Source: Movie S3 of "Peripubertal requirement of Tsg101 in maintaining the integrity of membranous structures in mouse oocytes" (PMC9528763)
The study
The authors delete Tsg101, a component of the ESCRT-I membrane-remodelling complex, only in oocytes by crossing Tsg101 floxed mice with Zp3-cre mice. They compare oocytes with and without the gene from females of different ages.

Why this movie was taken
It is one of four time-lapse movies of in vitro maturation, covering two genotypes and two age groups. This one shows control oocytes (Tsg101 f/f, floxed gene not deleted) from Group II, peripubertal females aged 28 to 35 days. Oocytes were collected at the germinal vesicle (GV, prophase I) stage, generally after PMSG hormone priming, stripped of cumulus cells, and cultured in M16 medium at 37°C. Single-panel, greyscale transmitted-light view of a group of oocytes; no fluorescent marker. Images were taken every 1 h with a JuLI microscope; the methods state 12 h from the GV stage, but the file has about 18 distinct frames, so its exact end time is unsure. No clock or scale bar is visible.

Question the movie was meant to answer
How does the appearance of control oocytes change during culture, when, and do all the oocytes behave alike?

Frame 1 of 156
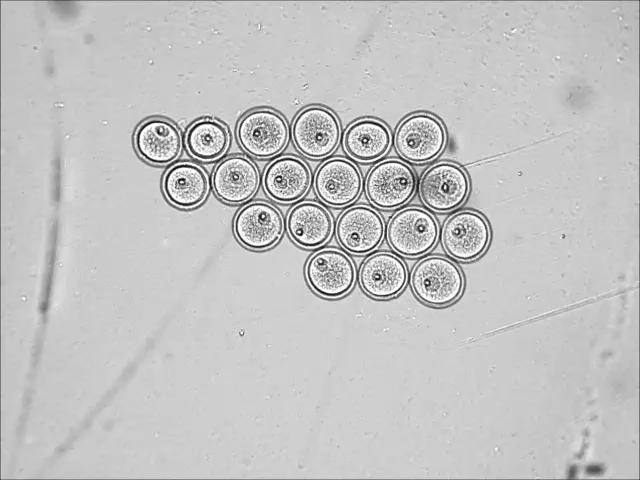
These twenty mouse oocytes are all still arrested in prophase I: each has a single dense, refractile nucleolus, and in many a paler round germinal vesicle is visible around it. Each oocyte is one large cell with granular, organelle-rich cytoplasm inside a glycoprotein shell, the zona pellucida, and no polar body is evident.

In the follicle, cGMP from the surrounding somatic cells enters the oocyte and inhibits PDE3A. This keeps cAMP and PKA activity high and holds CDK1–cyclin B inactive. Removing the cumulus cells and culturing in inhibitor-free M16 ends that supply, so oocytes competent to resume meiosis should activate CDK1, break down the germinal vesicle, build a spindle, migrate it to the cortex and extrude a first polar body. In other mouse studies breakdown usually takes one to three hours, and the polar body follows at roughly 8–12 hours.

These controls retain Tsg101, so they set the baseline timing and success rate for ESCRT-I-deficient oocytes. The group is not uniform: the germinal vesicle is central in some cells and close to the cortex in others, and two or three oocytes are noticeably smaller. The small ones may be incompletely grown and less competent, which the culture will test.

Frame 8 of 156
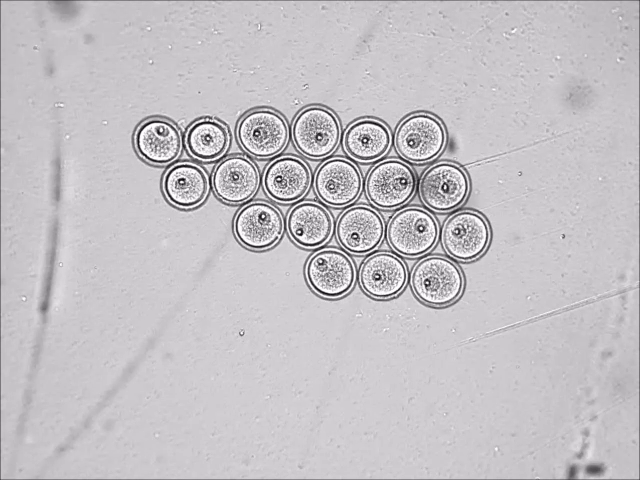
All twenty oocytes remain in prophase I arrest: every nucleolus keeps its position, the germinal vesicles visible at the start are still there, and no polar body has appeared. This says little about how firmly the arrest is held, because these frames repeat the opening image and no culture time has been sampled between them.

The unchanged nuclei therefore should not be read as a delay in meiotic resumption. Any fall in cAMP and early CDK1 activation would also be invisible in transmitted light until the nuclear envelope breaks down and the nucleolus disperses. The smaller oocytes cannot yet be told apart from the others in competence.

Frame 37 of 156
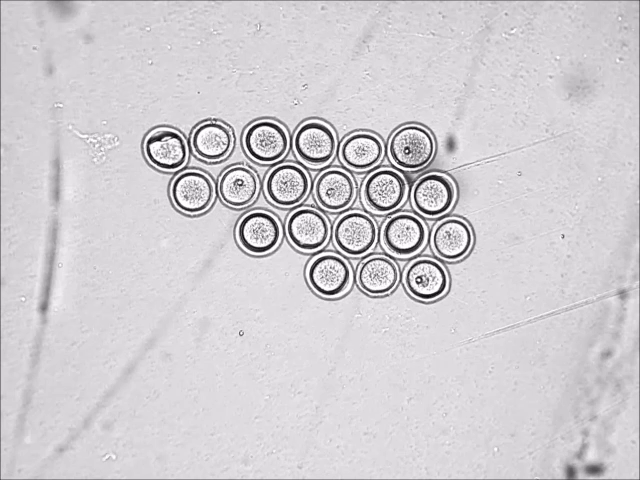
Most of these control oocytes have now resumed meiosis: about fifteen no longer show a nucleolus or germinal vesicle, so their nuclear envelopes have probably broken down. This second distinct image is roughly 3 h into culture if each twelve frames are an hour, or 1 h if the opening picture was only held longer. Either is plausible, since denuded mouse oocytes can reach about 55% breakdown by 1 h and 80% by 2 h (PMC4418673). CDK1–cyclin B is presumably active, dispersing the nucleolus and condensing the chromosomes for spindle assembly. Four oocytes still have a distinct nucleolus, so the group is not synchronous. Both of the smallest oocytes in the top row have lost theirs, which weakens my guess that small size meant low competence.

The oocytes have also shrunk within the zona, opening a perivitelline space, and the zonae are about 5% narrower. Before ovulation is triggered, tight attachment to the zona sets the mouse oocyte's size; release lets it regulate its own volume (PMC5429605). Rising medium osmolarity could add to this. The gap also surrounds oocytes with intact nuclei, so it does not require breakdown. One oocyte at the group's edge has pulled in from the zona on one side with an irregular cortex; this could be early damage or uneven detachment. No polar body is evident.

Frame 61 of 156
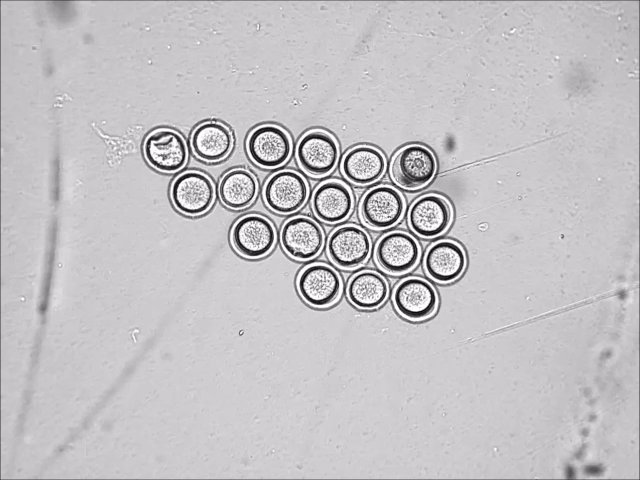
The late oocytes have caught up: three of the four that still had a nucleolus have lost it, the second oocyte of the second row about an hour after its row-mate. Nuclear breakdown is therefore probably complete in nearly every viable oocyte two hours after the previous note, roughly 5 h into culture if images are hourly from the start. Such a spread may reflect differences in how quickly each oocyte's cAMP falls and its CDK1 crosses the activation threshold.

The fourth, at the end of the top row, shrank abruptly and darkened before losing its distinct nucleolus, leaving a wide crescent inside the zona. It is probably dying rather than maturing. The edge oocyte at the opposite end of that row now has deep clefts. That could be degeneration, but in the companion movie of younger (Group I) controls some oocytes with equally folded surfaces later round up and form a polar body, so it does not establish death. The second third-row oocyte has developed a notched, uneven cortex, perhaps blebbing, and the margin of the third is slightly rough; neither looks like a polar body.

The others stay round with no clear polar body, as expected while spindles assemble and move toward the cortex, though neither step is visible here.

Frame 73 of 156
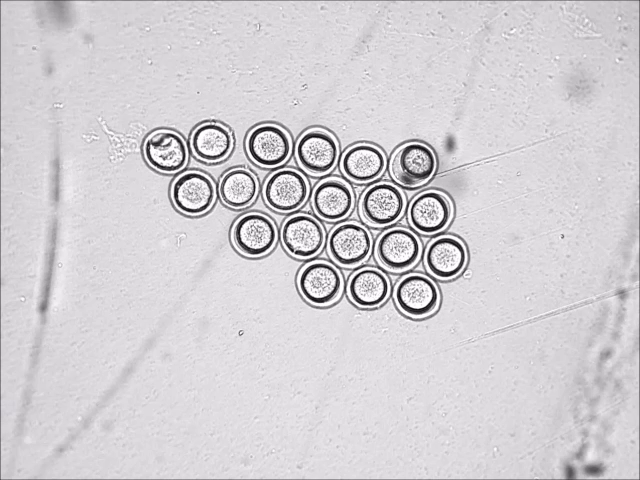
Most of these oocytes are probably now in meiosis I, with spindles assembled or moving toward the cortex. They stay round, with evenly granular cytoplasm, no returning nucleolus and no clear polar body. In mouse oocytes this long interval lets chromosomes attach and bi-orient before APC/C destroys securin and cyclin B1. Actin carries the spindle outward during the same period, but transmitted light resolves none of this. In other mouse oocytes spindles form over 3–4 h, migrate 4–7 h and divide 7–9 h after nuclear breakdown (PMC6168559). At only about 3 h after most of these nuclei were first seen to be gone, roughly 6 h into culture, the absence of polar bodies does not indicate arrest.

The second third-row oocyte keeps its notch in the same place, so this cortical change has held for at least two hours, and the first second-row oocyte now has a small irregularity at its margin. These could be early cortical remodelling or blebbing; neither shows a separated polar body.

The shrunken oocyte stays collapsed, and its central ring, probably a nucleolar remnant, blurs. The edge oocyte's clefts have rearranged into a smaller indentation, so its cortex is still moving, though it has not recovered a normal outline.

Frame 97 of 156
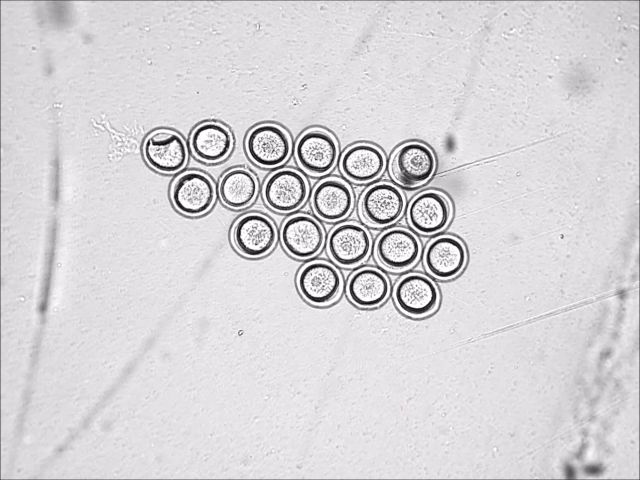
Most oocytes are probably still in metaphase I, with spindles at or approaching the cortex, and none shows a clear polar body beside it in the perivitelline space. At roughly 8 h into culture, about 5 h after most nuclei were first seen to be gone, this is not late: in other mouse oocytes anaphase and extrusion come 7–9 h after nuclear breakdown (PMC6168559). It gives no evidence of arrest.

In three oocytes, the first of the bottom row, the third of the third row and the fourth of the top row, the granules now gather into a rounded patch. This could be organelles around the spindle, or a structure lying above or below the cell; this view cannot separate them.

The third-row notch smoothed out early in the interval and did not return, so it was a reversible cortical deformation. Actomyosin contractility could cause such blebbing. In the first second-row oocyte the marginal irregularity has instead grown into a flattened stretch of cortex.

The edge oocyte's clefts have merged into one broad indentation, leaving a smoother outline elsewhere. This could be slow recovery or a stage of degeneration. The collapsed oocyte has not recovered, and its granular centre persists.

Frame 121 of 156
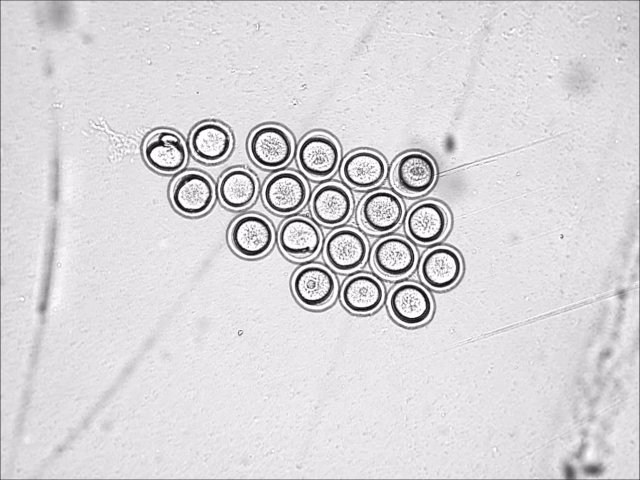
One oocyte, the second in the third row, is probably extruding its first polar body. Its lower cortex flattened abruptly between successive images, leaving a wider space and a small dense nub at one end. After cyclin B1 and securin are destroyed, an actomyosin ring normally pinches off a small cell over the cortical spindle. A bleb is the main alternative, since no separated body is resolved and an earlier notch here reversed.

In the first bottom-row oocyte, the granular patch has sharpened into a discrete ring, and its neighbour shows a fainter one. These could be polar bodies seen face-on, or vacuoles. The patch in the third oocyte of the third row dispersed, so it was more likely shifting organelles.

At roughly 10 h, about 7 h after most nuclei were first seen to be gone, this is the expected start of extrusion. Most oocytes still show no polar body in profile, but this view cannot rule out ones above or below the cell. The edge oocyte changes in the same step: its main cell body becomes a smooth oval and a separate lobe fills the former indentation. This may be its own division or a shed fragment; without a DNA marker the two look alike. The collapsed oocyte has not recovered.

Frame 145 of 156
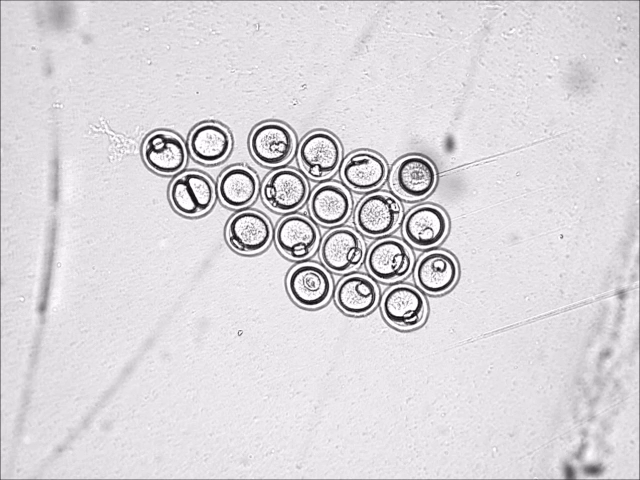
Most of these control oocytes are now completing meiosis I, extruding first polar bodies within about 2 h of each other, by roughly 12 h into culture. Eight carry a small rounded body beside or over the cell one image earlier and thirteen do now; a fourteenth, one of the small ones, has a flattened cortex that may be starting division. That is 7–9 h after most nuclei were first seen to be gone, matching the usual interval (PMC6168559). APC/C activation has presumably released homologous chromosomes over cortical spindles. The third-row candidate did produce a discrete body, supporting extrusion over blebbing.

The first oocyte of the second row furrowed inward from one side, then split into near-equal halves. Its spindle probably stayed central, since central anaphase without migration gives near-symmetric cleavage in other mouse oocytes (PMC6168559); fragmentation is the alternative.

The first bottom-row ring enlarged, fitting a polar body seen face-on, but its neighbour's faint ring vanished before a larger oval appeared elsewhere. The edge oocyte stays rounded beside a compact small body, which favours a reversible deformation over death.

Three other viable oocytes show no polar body. Two are the second-row cells that lost their nucleoli late, and only the third was small at the start. They may simply be running an hour or two behind, so failure cannot be inferred. The collapsed oocyte has not recovered.

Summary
These oocytes begin in prophase I arrest, normally maintained by follicular cGMP and high oocyte cAMP. Once isolated, most resume meiosis, presumably as cAMP falls and CDK1–cyclin B activates. The file holds eleven distinct images: the first lasts 36 frames and each later one 12. At 12 frames per hour throughout, it spans 0–12 h, as the methods state. If the opening image was merely held longer, all later times are 2 h earlier, but the intervals between later events do not change.

All twenty have a nucleolus in frame 1. By about 3 h (frame 37) roughly fifteen have lost it, and the cells have shrunk from zonae that are themselves about 5% narrower. By about 5 h three late oocytes have followed, while another collapses and probably dies. Most others then change little for hours, probably while spindles form and move to the cortex, neither of which is visible.

One oocyte probably begins extrusion near 10 h (frame 121). Eight have polar-body-like structures at 11 h and thirteen at 12 h (frame 145), 7–9 h after most nuclei were first seen to be gone. This matches the 7–9 h reported between nuclear breakdown and extrusion in mouse (PMC6168559). A fourteenth has a flattened cortex, one has split into near-equal halves, an initially clefted edge oocyte has a small body, three viable oocytes have none, and the collapsed cell has not recovered.

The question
The movie answers this largely. Control oocytes lose the nucleolus and germinal vesicle early (frames 1–37, the latest by frame 61), look nearly static through about frame 109, then mostly acquire polar-body-like structures between frames 121 and 145. They do not all behave alike. Nuclear breakdown is spread over at least two hours, and about thirteen of twenty probably complete an asymmetric division, with the rest delayed, symmetric, ambiguous or failing.

Absolute timing keeps a 2 h uncertainty because no clock is shown, and the record stops as extrusion is still spreading, so thirteen is a minimum. Some bodies overlie the cell, and chromosomes are unlabelled, so neither metaphase II arrest nor correct segregation can be judged. This movie alone cannot show what Tsg101 does.

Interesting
1. Late nuclear breakdown may mean late division. Two of the three late viable oocytes have no polar body at the last image, against one of sixteen earlier ones. Only one of the three lacking a body was small at the start, so size explains this less well. The late cells may just need another hour or two. Confidence is low with so few cells. Imaging past 16 h with cyclin B1 and chromatin reporters would separate delay from failure.

2. The first second-row oocyte has an irregular, then flattened cortex from frame 73, hours before it furrows into near-equal halves. Its spindle probably stayed central, and early cortical disturbance might be related, although fragmentation is possible. Confidence is low to moderate. Live imaging of DNA, tubulin and actin would show whether both halves receive chromosomes.

3. The edge oocyte is dented at frame 37 and clefted by frame 49, yet rounded beside a small body from frame 121 onward. A third-row oocyte's notch also smooths before it extrudes a polar body, and in the companion movie of Group I controls several folded oocytes do the same. Such shapes are therefore not a reliable sign of death. Confidence is moderate, though the edge oocyte's body could still be a fragment. A viability dye with a DNA label would decide.

